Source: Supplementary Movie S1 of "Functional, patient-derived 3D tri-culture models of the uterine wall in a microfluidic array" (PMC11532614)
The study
The authors take endometrial epithelial cells, endometrial stromal cells and myometrial smooth muscle cells from human biopsies, seed them in different orders into non-adhesive PDMS microwells in a microfluidic device, and examine how the cells organise in 3D culture.

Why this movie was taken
It belongs to the comparison of seeding orders. Smooth muscle cells were added to a microwell already holding an epithelial-stromal cluster, and live cells were filmed. Left: fluorescence overlaid on bright-field; right: the same field, fluorescence only. Green should be smooth muscle cells (the methods label them with CFSE). Red is not explained; it may be the stromal dye (CellTrace Far Red), but the epithelial fraction is not excluded. Some cells show no colour. The exact seeding protocol is not stated. The square microwell is 250 µm wide. The printed clock runs from 0.0 to 18.8 h over 227 frames (about 5 min apart if evenly spaced).

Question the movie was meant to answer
How do the added cells and the existing cluster behave and arrange themselves over time in the microwell?

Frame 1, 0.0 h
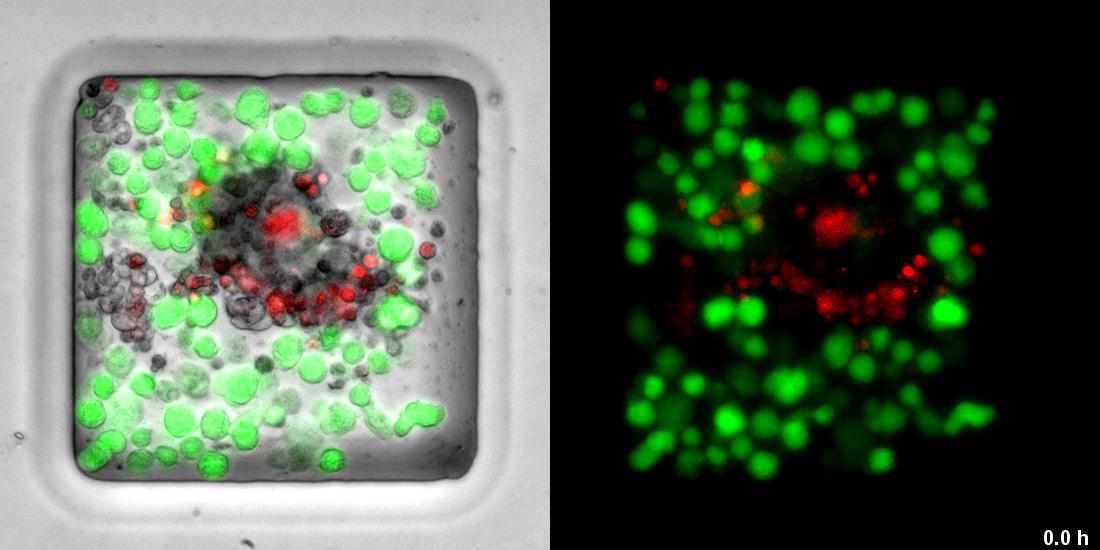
In the uterine wall, a hormone-responsive endometrium of epithelium and stroma lies directly on the smooth muscle of the myometrium, and this culture brings those three cell types together without a scaffold. The PDMS floor offers almost no adhesion, so cells can gain anchorage mainly from one another, through cadherins and, with time, from matrix they deposit and pull on through integrins and actomyosin. In other non-adhesive cultures, mammary epithelial lines form no spheroids when E-cadherin is blocked, and actin drives their aggregation (PMC6361217). The experiment asks whether late-arriving smooth muscle cells coat the existing epithelial-stromal cluster, mix into it, or assemble on their own.

At this moment the smooth muscle cells have been delivered but not yet organised. The CFSE-labelled cells are spheres roughly 12–20 µm across, mostly single or in pairs and scattered over the well, as expected of cells freshly detached from culture with no traction. The older cells already cohere in a dense central mass that blocks transmitted light. The second dye, possibly stromal, marks a patch in its core and an arc along one margin, while many cells carry no label. A loose clump near the wall is mostly unlabelled but holds some faint second-dye cells, so it is probably endometrial too. A few smooth muscle cells already lie against the cluster's flank, where the two dyes overlap; that could be cells stacked in depth rather than adhesion. Small dark bodies nearby are probably dying cells that never integrated.

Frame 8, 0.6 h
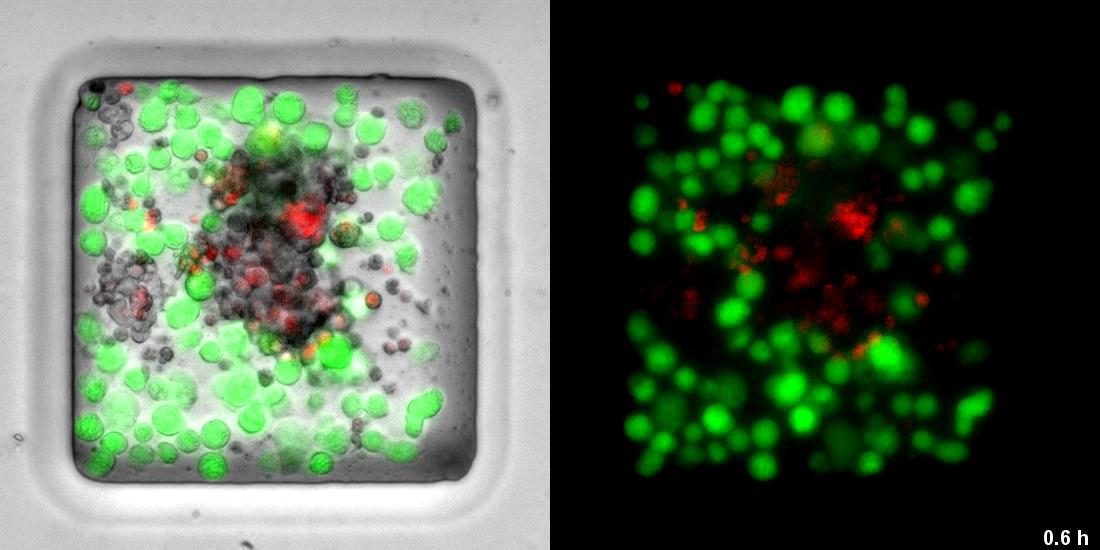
The older endometrial cluster is reshaping before the smooth muscle cells have organised. It goes from a broad mass with a trailing arc to a compact column, as the free end of the second-dye arc swings around and folds in beneath the core, leaving a cell-poor gap along that side. Most of this happens within about half an hour, and then it slows. Its cells are probably tightening their junctions by actomyosin contraction, although tipping or settling of a loosely held aggregate could contribute. Bulk flow is a weaker explanation, because most surrounding smooth muscle cells barely shift.

A large CFSE-labelled cell beside the arc's tip appears to travel roughly 75 µm with it while staying round. That is over 2 µm per minute, fast for independent crawling, and suggests it is being carried, perhaps through early adhesion. Most other smooth muscle cells remain spherical and scattered, so there is no collective coating yet. The mostly unlabelled clump near the wall rounds up but stays separate, consistent with cohesion acting locally there too.

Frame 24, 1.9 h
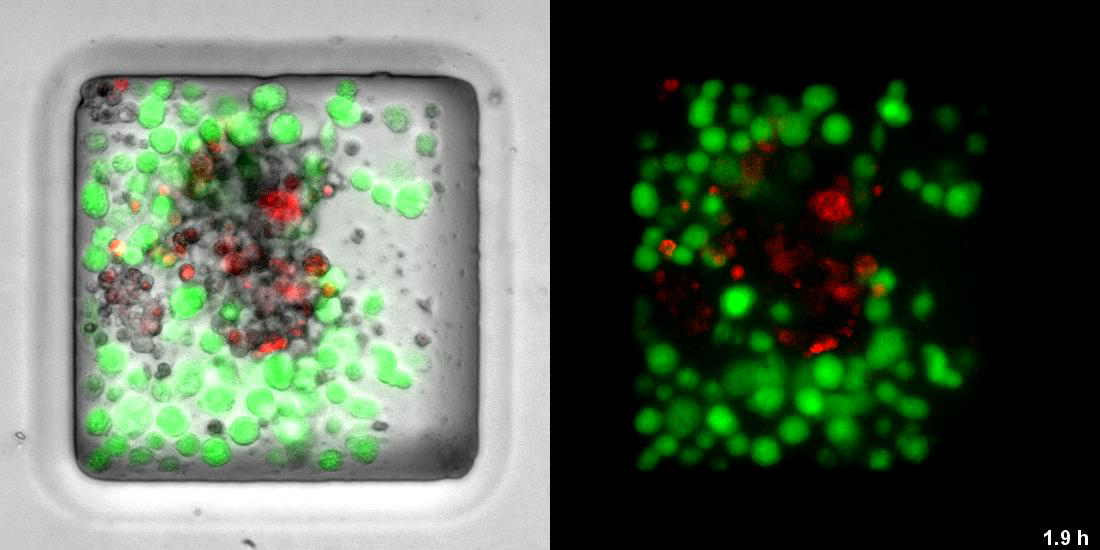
The smooth muscle cells are now beginning to gather, mostly by joining one another. Those in the emptier half of the well draw inward, clearing the opposite wall, while cells in the more crowded half hardly move. Near the flank, several neighbours settle into a short chain, and below the endometrial column they crowd and overlap into a dense bank. Because cells converge from different directions, uniform flow is a poor explanation. New cell-cell contacts, probably cadherin-based, could let actomyosin reel neighbours in, although settling or local convection may help, since small bodies shift too.

One round CFSE-labelled cell covers very roughly 50 µm in 1.3 h and reaches the column's flank, again suggesting it is pulled or carried rather than crawling. Contact there is still patchy, and most smooth muscle cells remain rounded, without a spread coat.

The endometrial column shifts slightly toward the crowded side but keeps its length and lumpy outline, so its rapid compaction has paused. The wall clump is still distinct.

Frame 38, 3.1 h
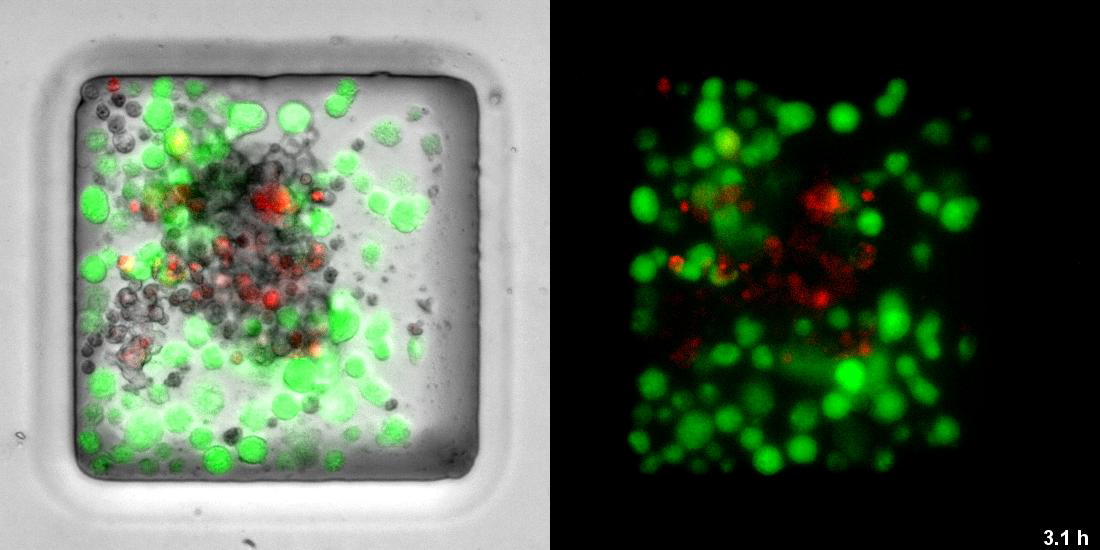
The smooth muscle cells are now making contact around more of the endometrial column, one cell or small group at a time. One CFSE-labelled cell slides roughly 35 µm along the column's open flank, fastest after 2.5 h, leaving the second-dye cell it had overlapped. That pairing was therefore not a firm junction. On the opposite flank, blurred CFSE signal builds up against the column, so smooth muscle cells are probably gathering above or below the focal plane; mixing into the mass cannot be judged.

In the gap by the wall clump, a round smooth muscle cell gives way to an irregular, elongated profile, then to separate rounder ones. This may be brief spreading or neighbours overlapping. Most other smooth muscle cells stay rounded, with no continuous coat.

The column keeps its overall size, though its lower second-dye arc breaks up and dims, perhaps by rotating out of focus. The wall clump loosens into distinct cells, some of them now bridging toward the column, so its earlier rounding was not lasting compaction.

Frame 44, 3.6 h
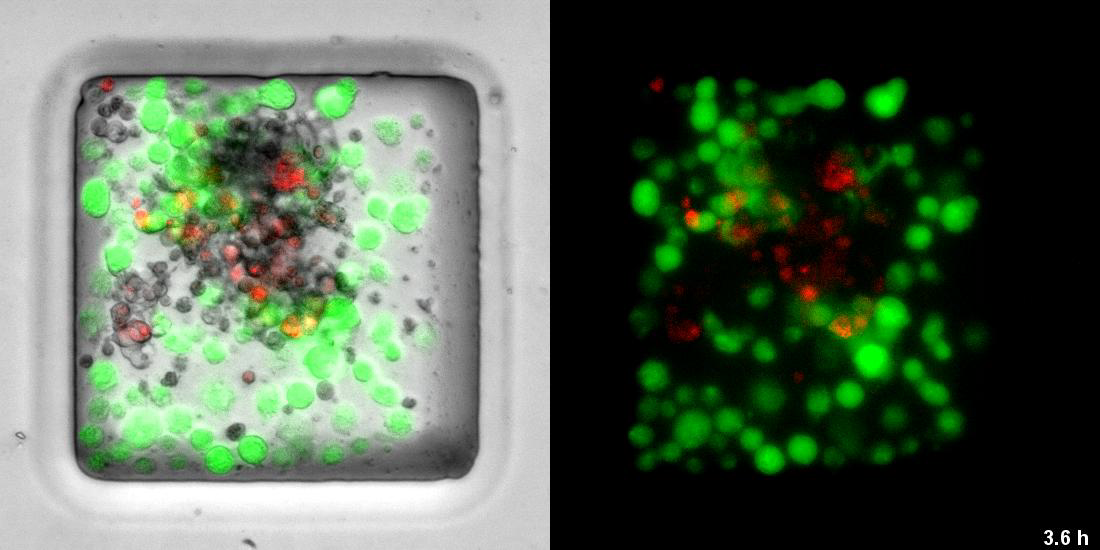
The smooth muscle cells are drawing together into local groups, and some of these groups are closing on the endometrial column. Along the column's crowded flank, the short CFSE-labelled chain moves roughly 30 µm at a steady pace, together with its second-dye neighbour. Such joint travel suggests a physical link, perhaps cadherin-based with actomyosin pulling, though the moving column could be dragging them. The bank shifts toward the column's near end, where overlap of the two dyes grows. This could be early mixing, but stacking in depth looks the same.

Beyond the column's far end, a single round smooth muscle cell joins a pair and they tighten into one clump, so cells also pair off away from the endometrium. On the open flank, a thin CFSE strand appears late between one cell and the column, possibly a protrusion.

The column's dense core shifts almost 20 µm away from the bank while its midsection barely moves, so it is deforming or tilting. The wall clump's bridges thin, so that link was weak.

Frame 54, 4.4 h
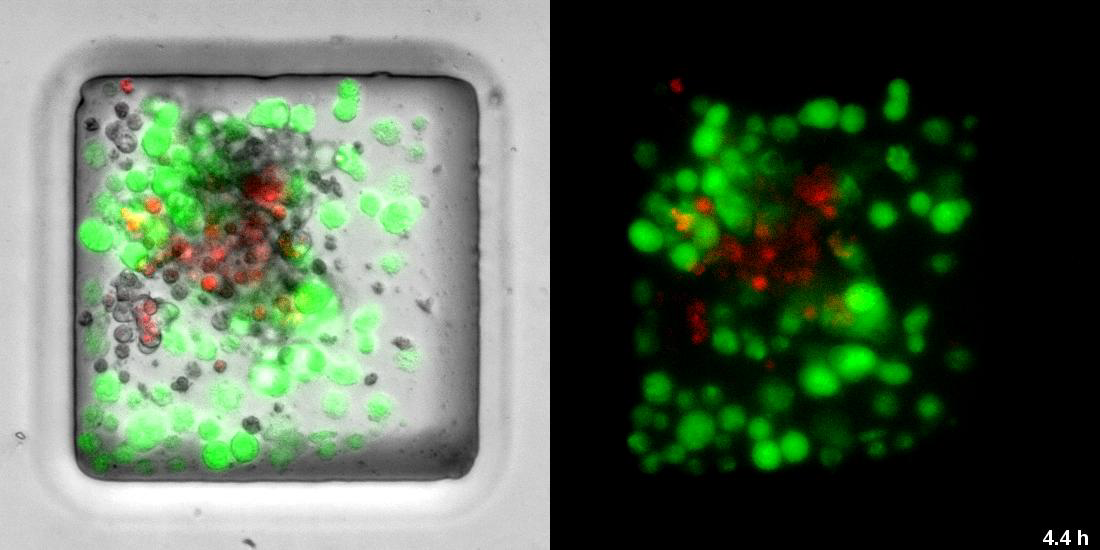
The endometrial column is compacting again. The distance from the second-dye patch in its core to the mixed-dye edge near the bank falls by roughly 15 µm, while most of its labelled cells shift toward the crowded flank. Contractile tension across its junctions would explain this, though the core also becomes less opaque, so tilting may contribute.

The column's pull also seems to test its links with the smooth muscle cells. The bank first stretches into a chain, then parts at about 4.0–4.2 h: the large CFSE-labelled cell at the column follows it inward, while its neighbours stay outside and regroup. Adhesion to the column probably outlasted that between the smooth muscle cells here. On the crowded flank, smooth muscle cells pack more closely against the column, still without a continuous coat.

The clump beyond the far end, which I described as tightening, comes apart, and one cell joins a neighbouring group. The possible open-flank protrusion also disappears. Many contacts are evidently still reversible.

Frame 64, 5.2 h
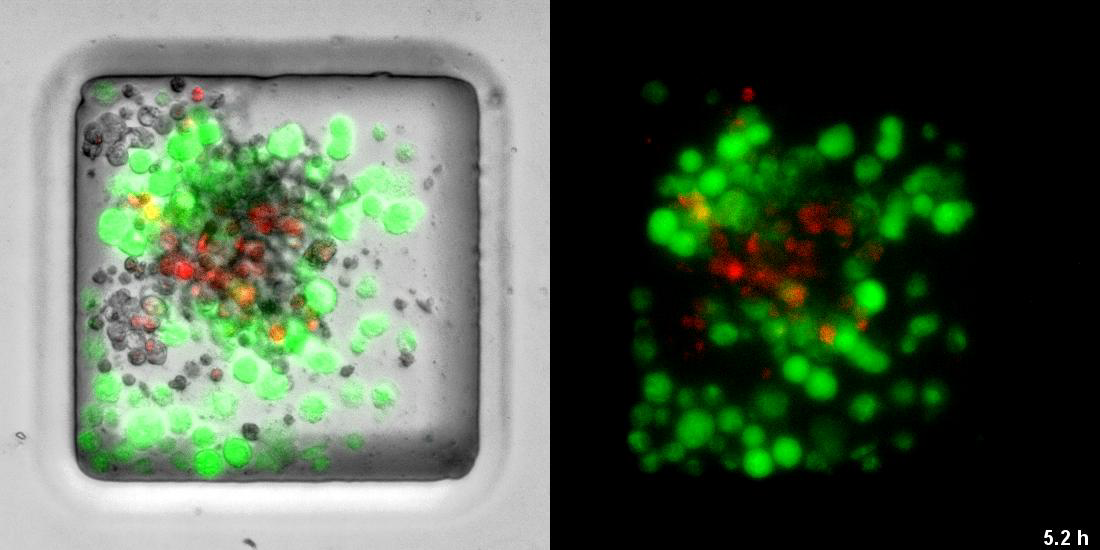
The endometrial column is rounding into a thicker mass, and the smooth muscle cells are closing around its ends and flanks. The core's second-dye patch stays put until about 4.8 h, then moves nearly 20 µm toward the near end and spreads out. The mixed-dye edge moves the same way, so the column shifts as a unit while shortening only slightly. Junctional contraction may continue, but rolling could account for the spreading patch.

That shift brings the near end back against the nearby smooth muscle bank. The large CFSE-labelled cell and the mixed-dye edge draw apart before 5.0 h, so their bond was weaker than I inferred.

On the crowded flank toward the far end, several smooth muscle cells move about 15–25 µm inward, and late in the interval those beyond the open flank draw into a loose arc. These different directions argue against uniform flow. Most remain rounded, and those along the distant wall barely move. Unlabelled cells now form a corner clump, gathered or uncovered there.

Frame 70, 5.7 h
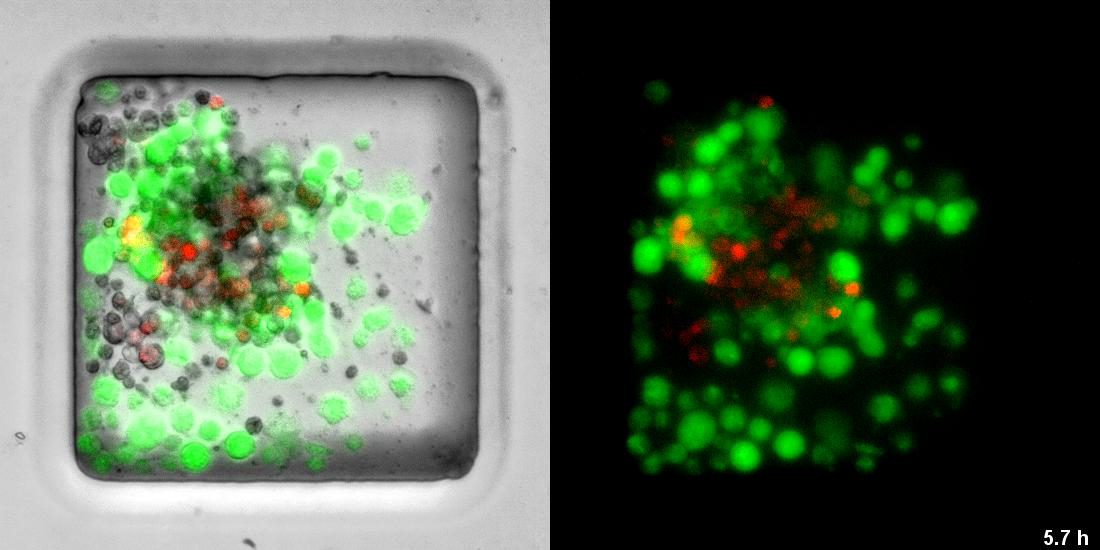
The cells at the edge of the endometrial cluster are now circulating around it in a shared direction while it keeps drawing in. On the open flank, a grainy cell carrying both dyes slides nearly 40 µm toward the far end. A CFSE-labelled smooth muscle cell at the far end travels about 45 µm across to the group on the crowded flank, whose cells shift toward the near end. The second-dye patch just inside that flank instead moves slightly the opposite way, so this is not simple rigid rotation. Cells probably slide over a contracting core, though tumbling or local flow could contribute; smooth muscle cells by the distant wall barely move.

At the near end, a large smooth muscle cell and neighbouring second-dye cells move steadily inward together, by roughly 20–25 µm, suggesting attachment. On the crowded flank, two touching smooth muscle cells separate late: one goes inward against second-dye cells, the other toward the wall. Contact with the cluster is growing, but the coat remains incomplete.

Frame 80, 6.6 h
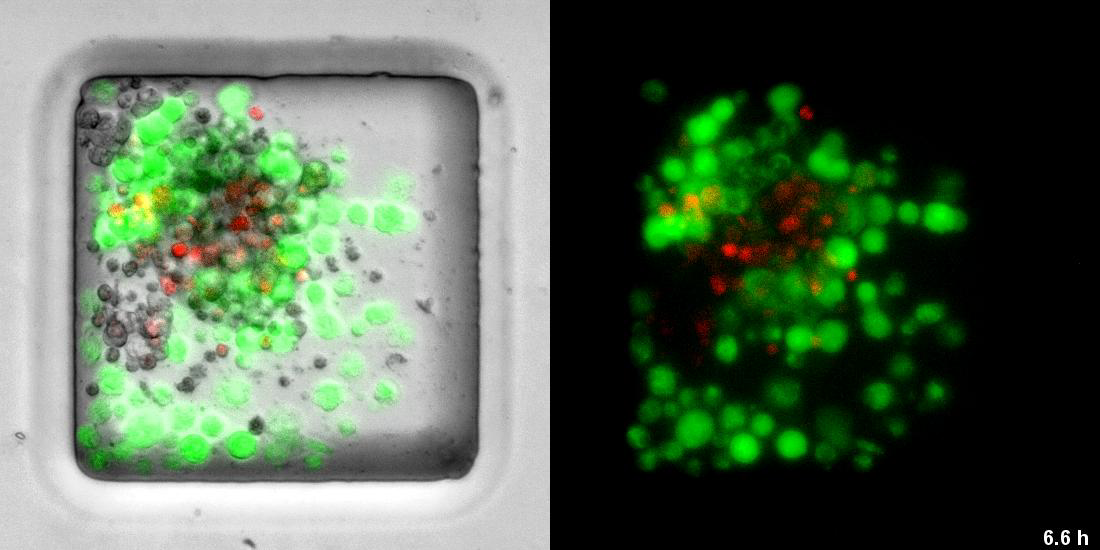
The smooth muscle cells are now closing over the endometrial cluster in pieces, which contact each other but still slip. By about 5.9 h, two large CFSE-labelled cells at the near end step inward together by roughly 15 µm, then hold. On the open flank's far shoulder, a loose pair tightens and slides about 25 µm onto the core. These moves from different sides fit contractile pulling through new contacts better than bulk flow, and cells along the distant wall barely move.

On the crowded flank, the mixed-dye group hardly shifts until 6.4 h, then jumps nearly 20 µm toward the far end and bunches up, opening a gap from second-dye cells beside it. Because this reverses its earlier drift, the circulation I described at 5.7 h was not sustained.

Faint CFSE signal now spreads over the near end while second-dye signal there recedes, suggesting a partial cover, although depth overlap could mimic it. The unlabelled corner clump also packs tighter, probably through its own cohesion.

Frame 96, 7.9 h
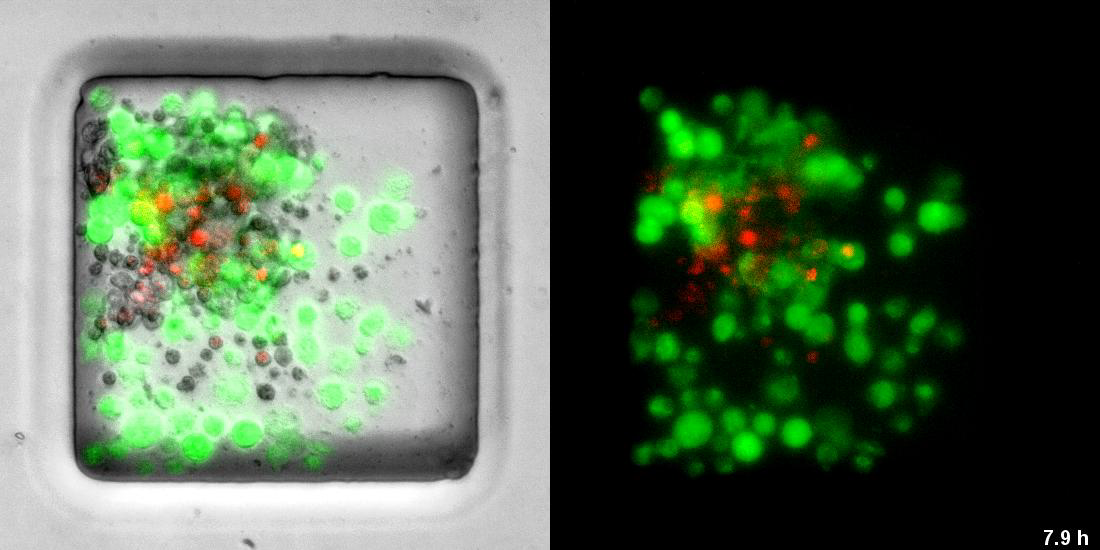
The endometrial cells are joining into a larger mass, while smooth muscle cells hold on only in places. From about 7.0 to 7.5 h the wall clump, which contains some faintly second-dye-labelled cells, closes in by roughly 20 µm and meets the cluster's crowded flank. Second-dye cells on that flank first shift outward and bunch near the clump, then move back inward by about 25 µm. Adhesion between endometrial cells, with actomyosin pulling on the new contact, would explain this, though rolling of the cluster may contribute.

The mixed-dye group tightens against the core, and two near-end smooth muscle cells pair and draw slightly inward. On the open flank, however, several smooth muscle cells drift outward and the chain to the outlying pair breaks, exposing unlabelled cells; one CFSE-labelled cell later returns, overlapping second-dye signal.

The near-end cover I suggested at 6.6 h has not sealed: second-dye cells reappear among the CFSE signal, from mixing or depth overlap. The distant-wall bank stays put.

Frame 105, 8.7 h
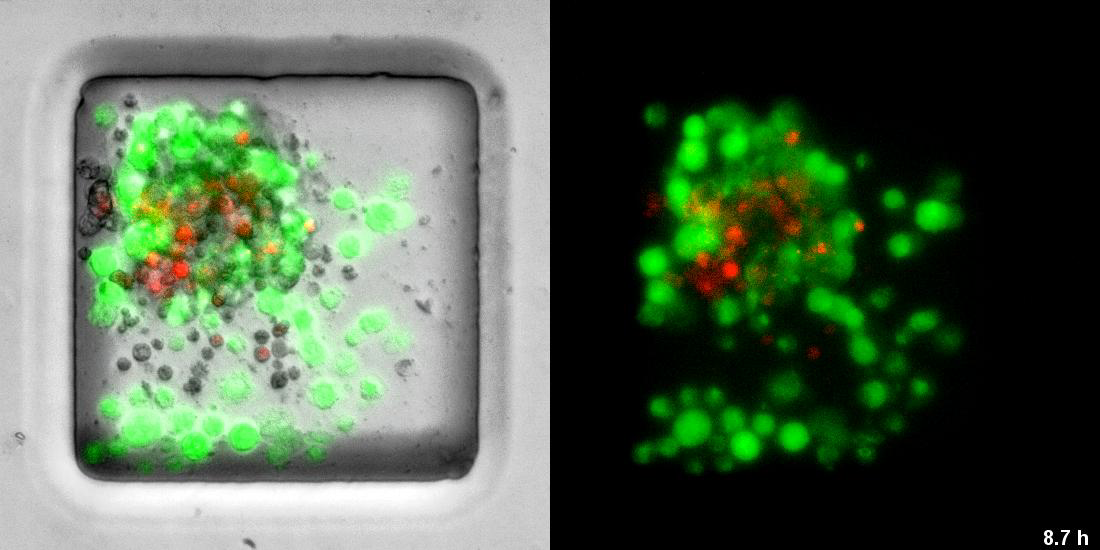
The endometrial mass is taking in the wall clump and rounding up, while smooth muscle cells line more of its rim. The clump's faint second-dye cells retract by roughly 20 µm, mostly before 8.2 h, then pack into a brighter patch within the rounder outline. Growing contact area and cortical tension would drive this, with rolling possibly contributing. The mostly unlabelled corner clump instead condenses against the wall and is left behind as the cluster draws away.

Smooth muscle recruitment remains selective. Two neighbours on the crowded flank part: one moves about 25 µm inward onto the cluster, while the other slides a similar distance along the wall and meets an incoming CFSE-labelled group. Along the open flank, CFSE-labelled cells settle into an arc, but the cluster's centre stays poor in CFSE signal and second-dye cells remain exposed where the wall clump joined. A small second-dye body on the open flank slips off its CFSE-labelled partner, so that overlap was contact or stacking rather than one double-labelled cell.

Outside, after 8.5 h, several smooth muscle cells link into a chain, so they still adhere to one another. The distant-wall bank barely moves.

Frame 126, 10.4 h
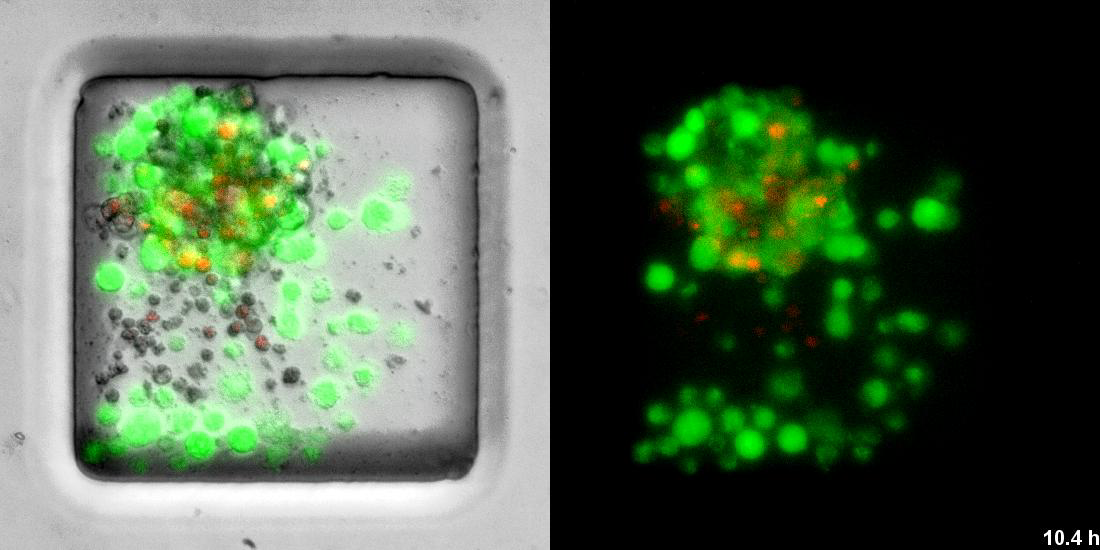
The cluster briefly loosens, then gathers into a rounder mass as CFSE-labelled signal spreads across its centre. On the side facing the distant-wall bank, second-dye cells and a CFSE-labelled smooth muscle cell extend into a tail by about 9.2 h. The tail then retracts by roughly 30–40 µm, mostly before 9.8 h. Actomyosin tension through surviving junctions could reel it in, though tumbling could contribute.

The cluster's centre, still poor in CFSE at 8.7 h, fills with broad, soft-edged patches, and its CFSE signal rises about 1.8-fold by 10.4 h while the bank's barely changes. Smooth muscle cells have probably flattened over the mass or entered it, although rolling or cells stacked out of focus could look the same. Two second-dye cells that swing round together to the rim are increasingly overlapped by this signal.

The retreat leaves behind small, dark, mostly unlabelled bodies, probably dying or poorly adhesive cells that were shed or merely uncovered.

Outside, the chain breaks by 9.0 h, and its inner end moves about 35 µm to the open flank, where an incoming outlier meets it. The bank stays still, and the coat remains uneven.

Contrary to my 8.7 h note, the corner clump was not permanently left behind: it rounds up, leaves the wall and reaches the cluster's edge.

